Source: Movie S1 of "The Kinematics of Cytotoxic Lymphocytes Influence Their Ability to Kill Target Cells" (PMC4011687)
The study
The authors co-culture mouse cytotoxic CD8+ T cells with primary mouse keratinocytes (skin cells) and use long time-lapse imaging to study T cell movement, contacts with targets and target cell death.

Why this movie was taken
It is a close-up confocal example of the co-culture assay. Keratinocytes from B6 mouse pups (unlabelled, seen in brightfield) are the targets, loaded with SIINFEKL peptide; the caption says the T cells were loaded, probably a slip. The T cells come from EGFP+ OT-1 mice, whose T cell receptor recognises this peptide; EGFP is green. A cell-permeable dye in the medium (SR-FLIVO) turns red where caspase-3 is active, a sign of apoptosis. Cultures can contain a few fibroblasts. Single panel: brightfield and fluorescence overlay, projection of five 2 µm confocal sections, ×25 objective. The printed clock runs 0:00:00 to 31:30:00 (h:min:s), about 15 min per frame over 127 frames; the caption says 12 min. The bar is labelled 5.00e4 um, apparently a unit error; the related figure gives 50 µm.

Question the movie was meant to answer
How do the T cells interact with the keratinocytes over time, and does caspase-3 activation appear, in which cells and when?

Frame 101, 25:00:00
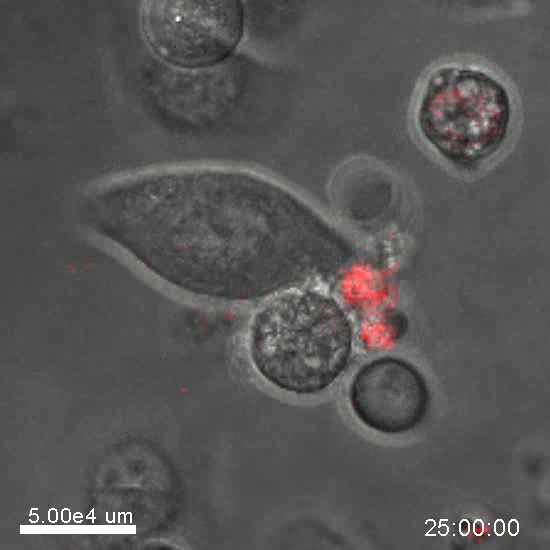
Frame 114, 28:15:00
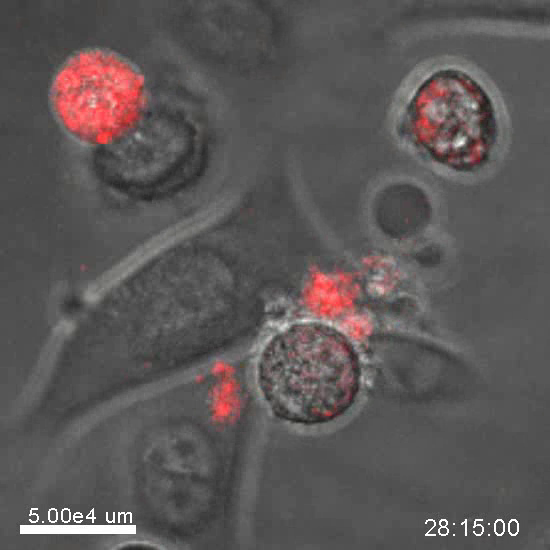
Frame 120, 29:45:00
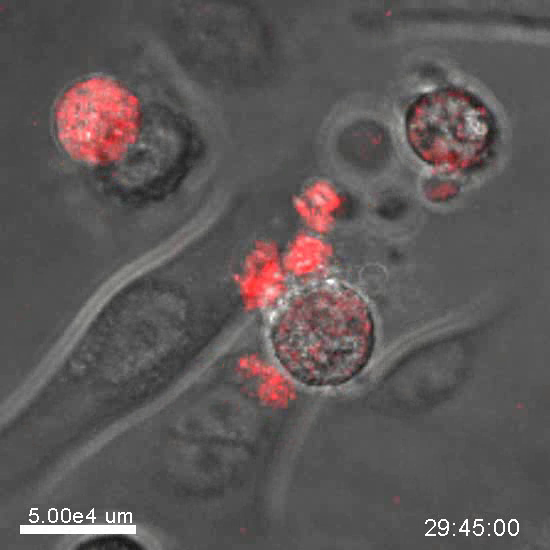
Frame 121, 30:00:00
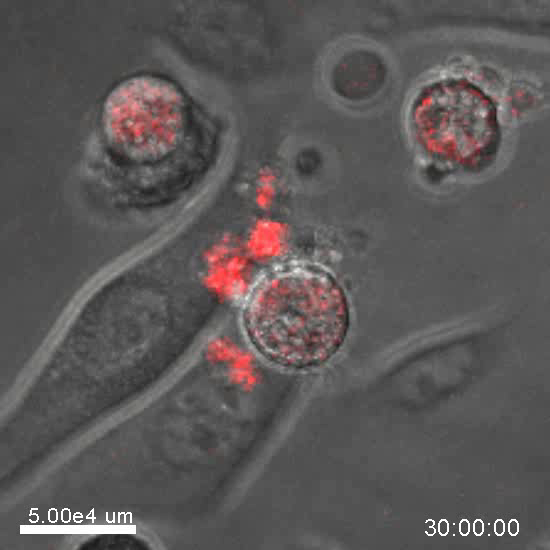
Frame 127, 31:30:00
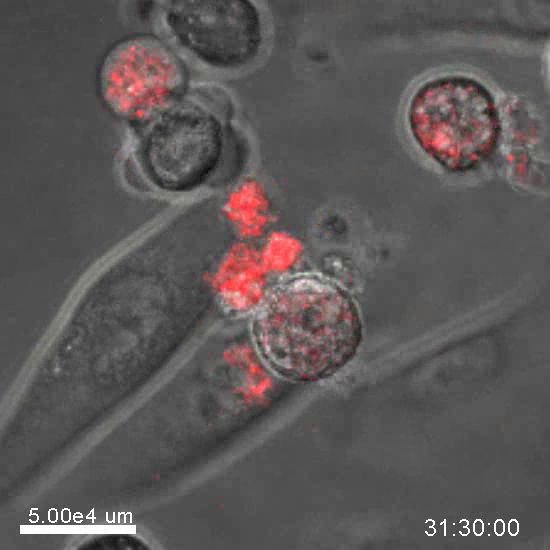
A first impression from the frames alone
Blebbing and collapse come hours before clear SR-FLIVO signal in two keratinocytes. Frames: the contacted cell changes from smooth at 21:00 to a granular sphere with lobes by 21:45, yet holds only stray SR-FLIVO specks through 25:00 and is broadly speckled only by 29:15-29:45. The separate cell blebs from 19:15 and is clearly speckled only by 23:00-25:00. The 21:30 frame cannot be used as evidence because debris signal also dims there, but at 23:15 and 24:15 nearby debris is bright while the cell is not. Known: in classical apoptosis caspase-cleaved ROCK1 drives blebbing, so caspase activity should come first. Inference: the blebbing could be caspase-independent (perforin injury, calcium entry or granzyme substrates acting directly), with late caspase-3 activity or dye entry following. Slow dye uptake is the main alternative.

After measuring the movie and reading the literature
Dying skin cells bleb before turning red
In four of five dying keratinocytes followed in two movies, bubbling came about two to nine hours before the cell body lit up with a caspase dye (the fifth never lit up), but the dye may simply report late, so this does not show that blebbing happens without caspase.

No available data test the mechanism: there is no second caspase reporter, no membrane dye, and no inhibitor experiment scored by blebs. What can be tested is order. Blebbing came before whole-cell red in 4 of 5 hand-picked blebbing keratinocytes; the fifth never reddened before its movie ended. One of the four is compromised, leaving three clean cases.

In this movie the separate keratinocyte throws out lobes at 19:15. Its red stays near zero until about 22:00 and grows through 25:00, while red in the whole field is at its lowest, so gain or focus cannot explain it. The contacted keratinocyte is smooth at 21:00 and lobed at 21:15; its centre is dark until about 26:00 and broadly speckled only from 27:45-29:30. Debris touching it at 21:45-22:00 is as bright as at 28:00, yet the cell is dark. After 27 h, however, debris and cell brighten together, so focus may contribute.

The contacted cell is the compromised case. Red puncta lay over or beside its nucleus from about 9:00 to 16:15 and again at 19:30-19:45. Whether they were inside or stuck on cannot be told. They may be why the Methods date apoptosis to around 14 hours (inference).

In movie S7, taken by epifluorescence, cell A blebs at 6:18-6:36 and reddens at 9:00. Cell B blebs near 13 h and reddens at 22:12, as its core darkens. Cell C blebs and is not red by the end. The single death in S8/S9 shows no long delay, though red T cells overlie it. S4 gave no scorable sequence.

A late reporter is the best account. The authors call the red signal weak and thresholded, and core darkening in cell B suggests that membrane failure may admit dye. Against this, a third round cell here reddens within one or two frames, so the dye can act fast; its swelling beforehand is negligible, and cell A shows no clear loss of halo. Caspase-independent blebbing is not excluded, but Fig. 3C, where a caspase inhibitor keeps survival near control, leans against it, with the caveat that survival is scored by the same dye.

The paper states colour change and then blebbing, and Figs 2, 3 and 5 time no individual bleb. The useful residue is modest: in these five cells, red onset was a poor clock for collapse. NK killing with blebs outside classical apoptosis is already known.

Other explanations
1. Caspase-independent blebbing, caspase-3 later: about 12%. For: the order in 4 of 5 cells, 3 clean. Against: early red in the contacted cell; no T-cell contact established for the separate cell or for S7 A and B; Fig. 3C has KC survival near control with Z-DVED-FMK, which, if it reflects true survival, argues for caspase dependence.
2. Confocal slab or focus misses red in tall rounded cells, as sole cause: about 13%. For: green drop-outs, debris rising with the contacted cell after 27 h. Against: bright debris beside a dark cell at 21:45-22:00; separate cell rises while field red is low; S7 repeat.
3. Caspase-3 first, at about 9-16 h, then the patch left the plane or faded (the paper's reading): about 12%, contacted cell only. For: patch moves with the cell for hours. Against: looks like nearby adherent debris; the cell stays spread; no such patch seen in the separate cell.
4. Non-apoptotic lytic death with non-specific dye retention: about 3%.

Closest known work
Nearest: PMC4011687, opened: same movie and dye, states the opposite order. What is left as new is only the per-cell order and lag in five cells. PMC8323222 (Zhu 2021), opened by passages: NK killing of epithelial cancer lines with a granzyme-B FRET reporter; ROCK-linked large blebs, leakage and necrosis not preceded by MOMP. Same: lymphocyte killing with blebs outside classical apoptosis. Differs: NK cells, cancer lines, specific reporters, no SR-FLIVO. PMC6092488 (NK granzyme and caspase reporters in single targets), abstract only. PMC3399409 (FLICA binds active caspases covalently), abstract only. Six searches (39 are five with results; no other search was informative or run) found no paper timing SR-FLIVO against blebs in keratinocytes: count them as five.

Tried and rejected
Global dye or gain rise: rejected for the separate cell. Focus as sole cause: disfavoured by bright debris beside a dark cell and by S7; not excluded for the contacted cell after 27 h. Frames 76 and 87 not used (colour or focus lost). Shrinkage concentrating dye: unlikely by eye, the contacted sphere keeps its size. Swelling before reddening of the third cell: too small to rely on. Membrane failure as a general cause: core darkening seen in 1 of 2 reddening S7 cells only. S8/S9 rejected as a clean repeat, S4 as a control, S2 not scored. T-cell contact of the separate cell and S7 cells: not established.

